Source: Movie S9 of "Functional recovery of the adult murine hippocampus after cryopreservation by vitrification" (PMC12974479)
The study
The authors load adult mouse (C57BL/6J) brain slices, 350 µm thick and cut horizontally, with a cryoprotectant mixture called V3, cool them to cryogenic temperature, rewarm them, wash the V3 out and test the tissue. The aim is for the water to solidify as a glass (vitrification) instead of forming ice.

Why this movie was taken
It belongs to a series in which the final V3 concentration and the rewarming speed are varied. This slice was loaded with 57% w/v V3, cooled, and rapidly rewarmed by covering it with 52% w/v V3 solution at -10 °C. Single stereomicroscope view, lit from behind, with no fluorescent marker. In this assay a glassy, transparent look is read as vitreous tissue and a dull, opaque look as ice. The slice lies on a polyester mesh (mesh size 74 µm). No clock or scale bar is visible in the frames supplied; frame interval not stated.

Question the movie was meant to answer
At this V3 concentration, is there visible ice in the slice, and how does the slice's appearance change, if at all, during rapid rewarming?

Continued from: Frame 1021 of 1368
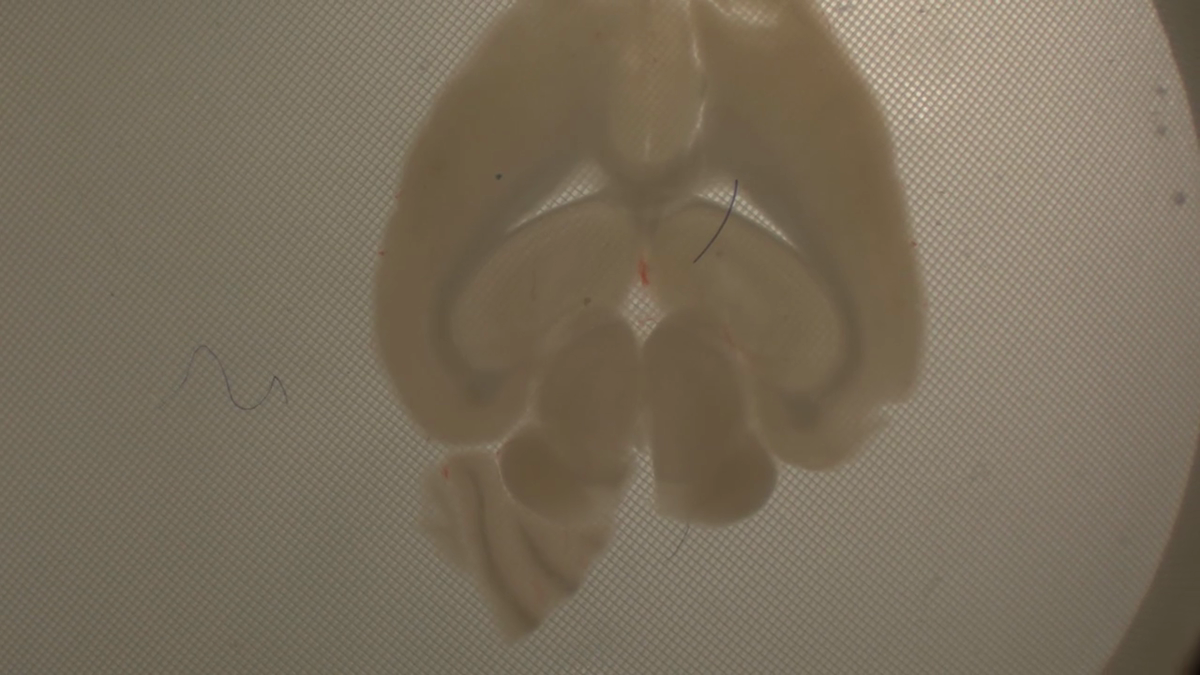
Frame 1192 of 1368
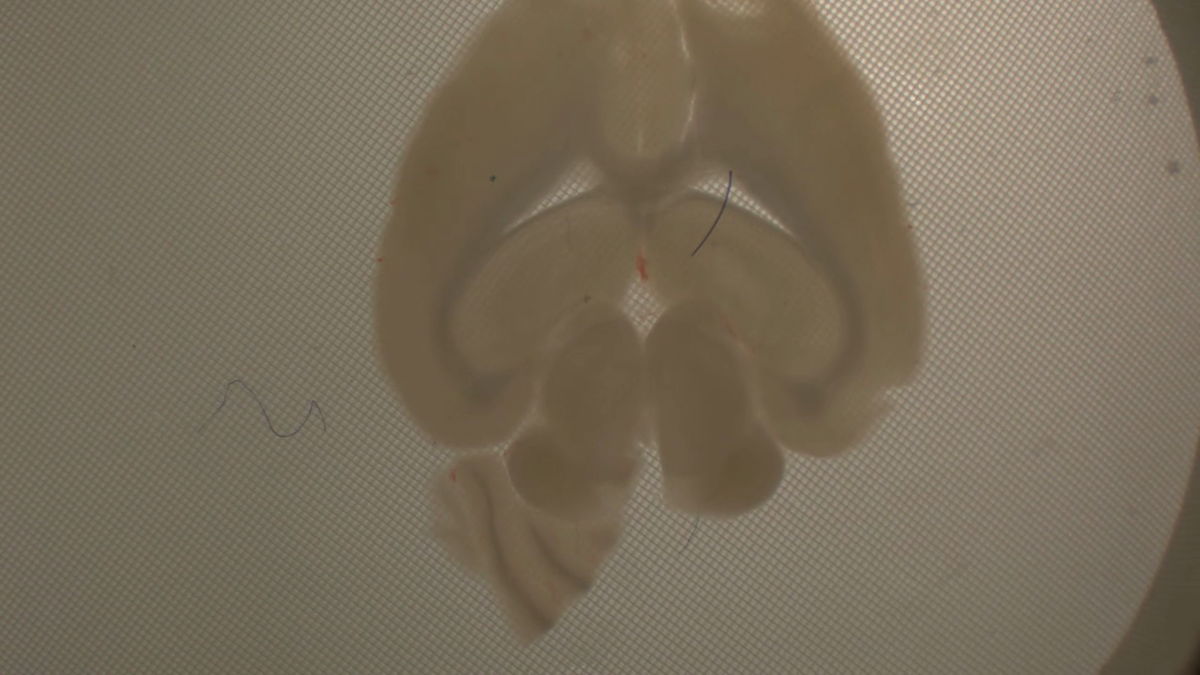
The slice remains a stable, ice-free tissue, and the main gain is a little more visible anatomy. Faint curved bands emerge inside the hippocampi, probably cell layers and fibre-rich layers, and the reddish thread along the inner border of one hippocampus stands out more. The mesh also shows slightly better through the hippocampus on the side of the cerebellar piece. The gains are slight, and the bare mesh looks a little crisper too, so further evening-out of the V3 above explains part of this. A closer refractive match as V3 and water redistribute within the tissue could add to it and cannot be separated.

The brain turns about another three degrees as one piece, while the flecks at the two cortical margins stay the same distance apart to within about 1%. Exchange with the more dilute 52% V3 therefore still causes no gross swelling or shrinkage, perhaps because the concentration difference is small and the cold solution viscous.

The speck over one cortex turns with the tissue and is probably stuck to it, whereas the curled fibre slides toward the slice, so weak flow continues.

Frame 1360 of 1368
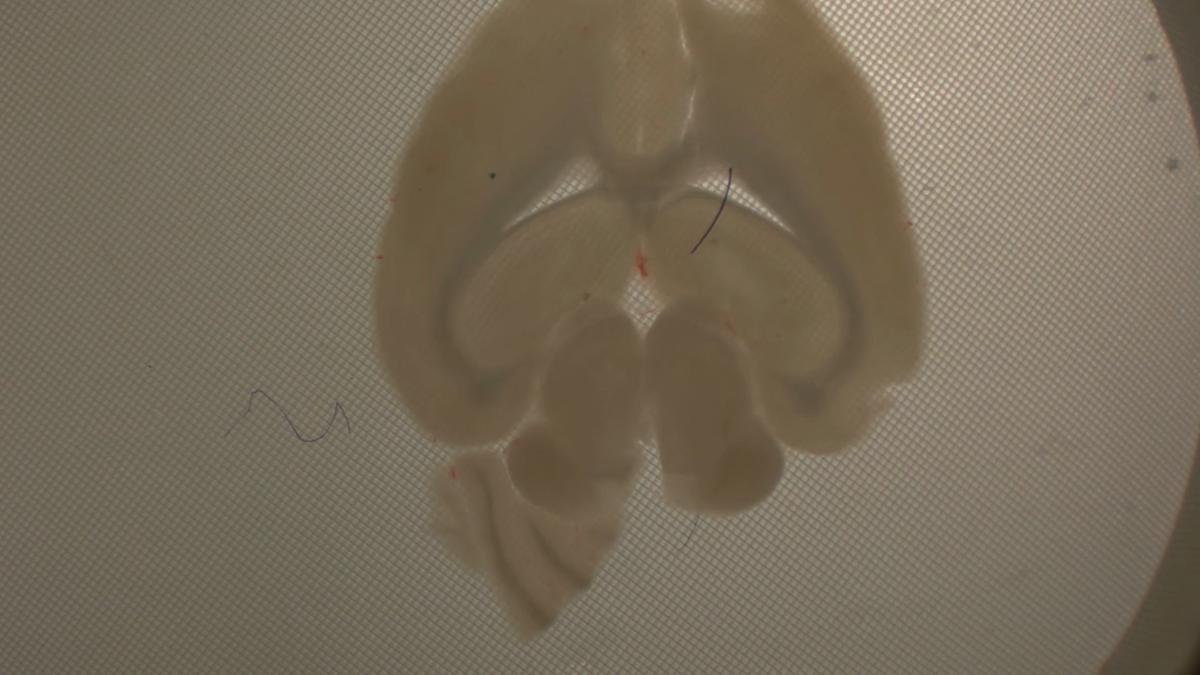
The slice ends the movie translucent, free of visible ice and still clearing slightly. The mesh now shows through parts of both hippocampi as a regular grid, in places about twice as strongly as at the start of this interval, while bare mesh gains only about 5-15%. The change is therefore centred on the brain rather than general, and fits either loss of a last uneven V3 layer above it or a better refractive match inside it; sharper recording of a still scene may add a little. Cortex, midbrain lobes and cerebellar piece show no new dull region.

The brain's slow turning has stopped, and the flecks at the two cortical margins remain equally far apart. Any continuing exchange of water and V3 is therefore too small or too balanced to change gross size. Only the curled fibre still creeps toward the slice, so the surrounding liquid is almost at rest.

Taken together, 57% V3 with rapid rewarming avoids dense ice, and no new ice is seen during rewarming. The fine mottle before immersion, gone afterward, suggests that cooling left sparse crystals, so 57% may sit just short of a fully glassy slice. Short-lived crystals during the veiled phase, and damage to membranes or synapses, would need other tests.

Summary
The system is a mouse brain slice whose cell and extracellular water has been partly replaced by V3. Cooled fast enough, such tissue can set as a glass. On rewarming, molecules regain mobility and nuclei can grow into ice, so warming must be fast. Times are frame numbers because the interval is unknown.

The slice arrives by frame 34. Through frame 172 it is translucent with no dense patch, but a fine fixed mottle lies in the hippocampi and medial frontal tissue, and the mesh in the midline gap looks broken up. Granular deposit, probably frost, lies on the mesh and grows. A pipette positions itself over frames 172–184. By frame 202 its liquid, presumably 52% V3, streams across the hippocampi, and it reaches the base of the cerebellar piece by 217. The mottle fades on contact. Tissue and bare mesh dull together, probably because unevenly mixed V3 bends the light. The veil shifts and thins between frames 217 and 676, with a probable skip in time at 367–370. From frame 850 to about 1192 the slice turns about seven degrees as one piece, and to frame 1360 the hippocampi clear a little further.

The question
No dense ice is visible, but the slice is probably not perfectly ice-free before rewarming. Its fine mottle (clearest around frames 130–187) is much weaker than the coarse grains at 56% V3; at 58% the mesh shows through the tissue as a regular grid instead. Sparse ice from cooling is the likeliest reading; frost or a rough surface could contribute. The darker bands follow probable white matter on both sides and persist to the end, so they are not ice.

During rapid rewarming the mottle is lost (by frame 205), the tissue dulls and loses contrast temporarily (frames 202–217), then regains detail (frames 541–676). The bare mesh dulls and clears with it and no chalky front appears, so mixing V3 explains the dulling better than new ice. The movie answers clearly for dense or lasting ice, but only partly for fine or brief ice hidden by the veil. It shows neither cooling nor temperature, and transparency does not prove tissue survival.

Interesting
1. The mottle suggests that 57% V3 lies near the limit for glass formation on cooling. Its place in hippocampi and medial frontal tissue may reflect local V3 loading or nucleation, or simply where the slice is clear enough to show it. Confidence is moderate that it is more than image grain, lower that it is ice. Cooling under a clear liquid or X-ray diffraction would test this.

2. Between frames 850 and 1360 the mesh becomes about three to five times stronger through one hippocampus, while bare mesh gains only about 15–20%. V3 and water evening out within the tissue could lower scattering; a thin uneven layer above it could look the same. Exchange causes no clear swelling: compared with frames 100–154, the outline is about 2% wider at 676 but only about 1% at 1360, within the optical distortion of the mesh. Confidence in tissue clearing is low. Repeating with matched-concentration V3 would test it.

3. The probable inferior colliculi stay darker than neighbouring midbrain on both sides. Myelin or cell density probably scatters more light there, but uneven V3 loading is possible. I am fairly sure of the contrast, less of its cause. Myelin staining and regional V3 measurement would separate these.

4. Reddish flecks at the midline, cortical margins and cerebellar base persist without spreading. They are probably blood retained in vessels, though trapped pigment would look similar. Vessel histology would test this.

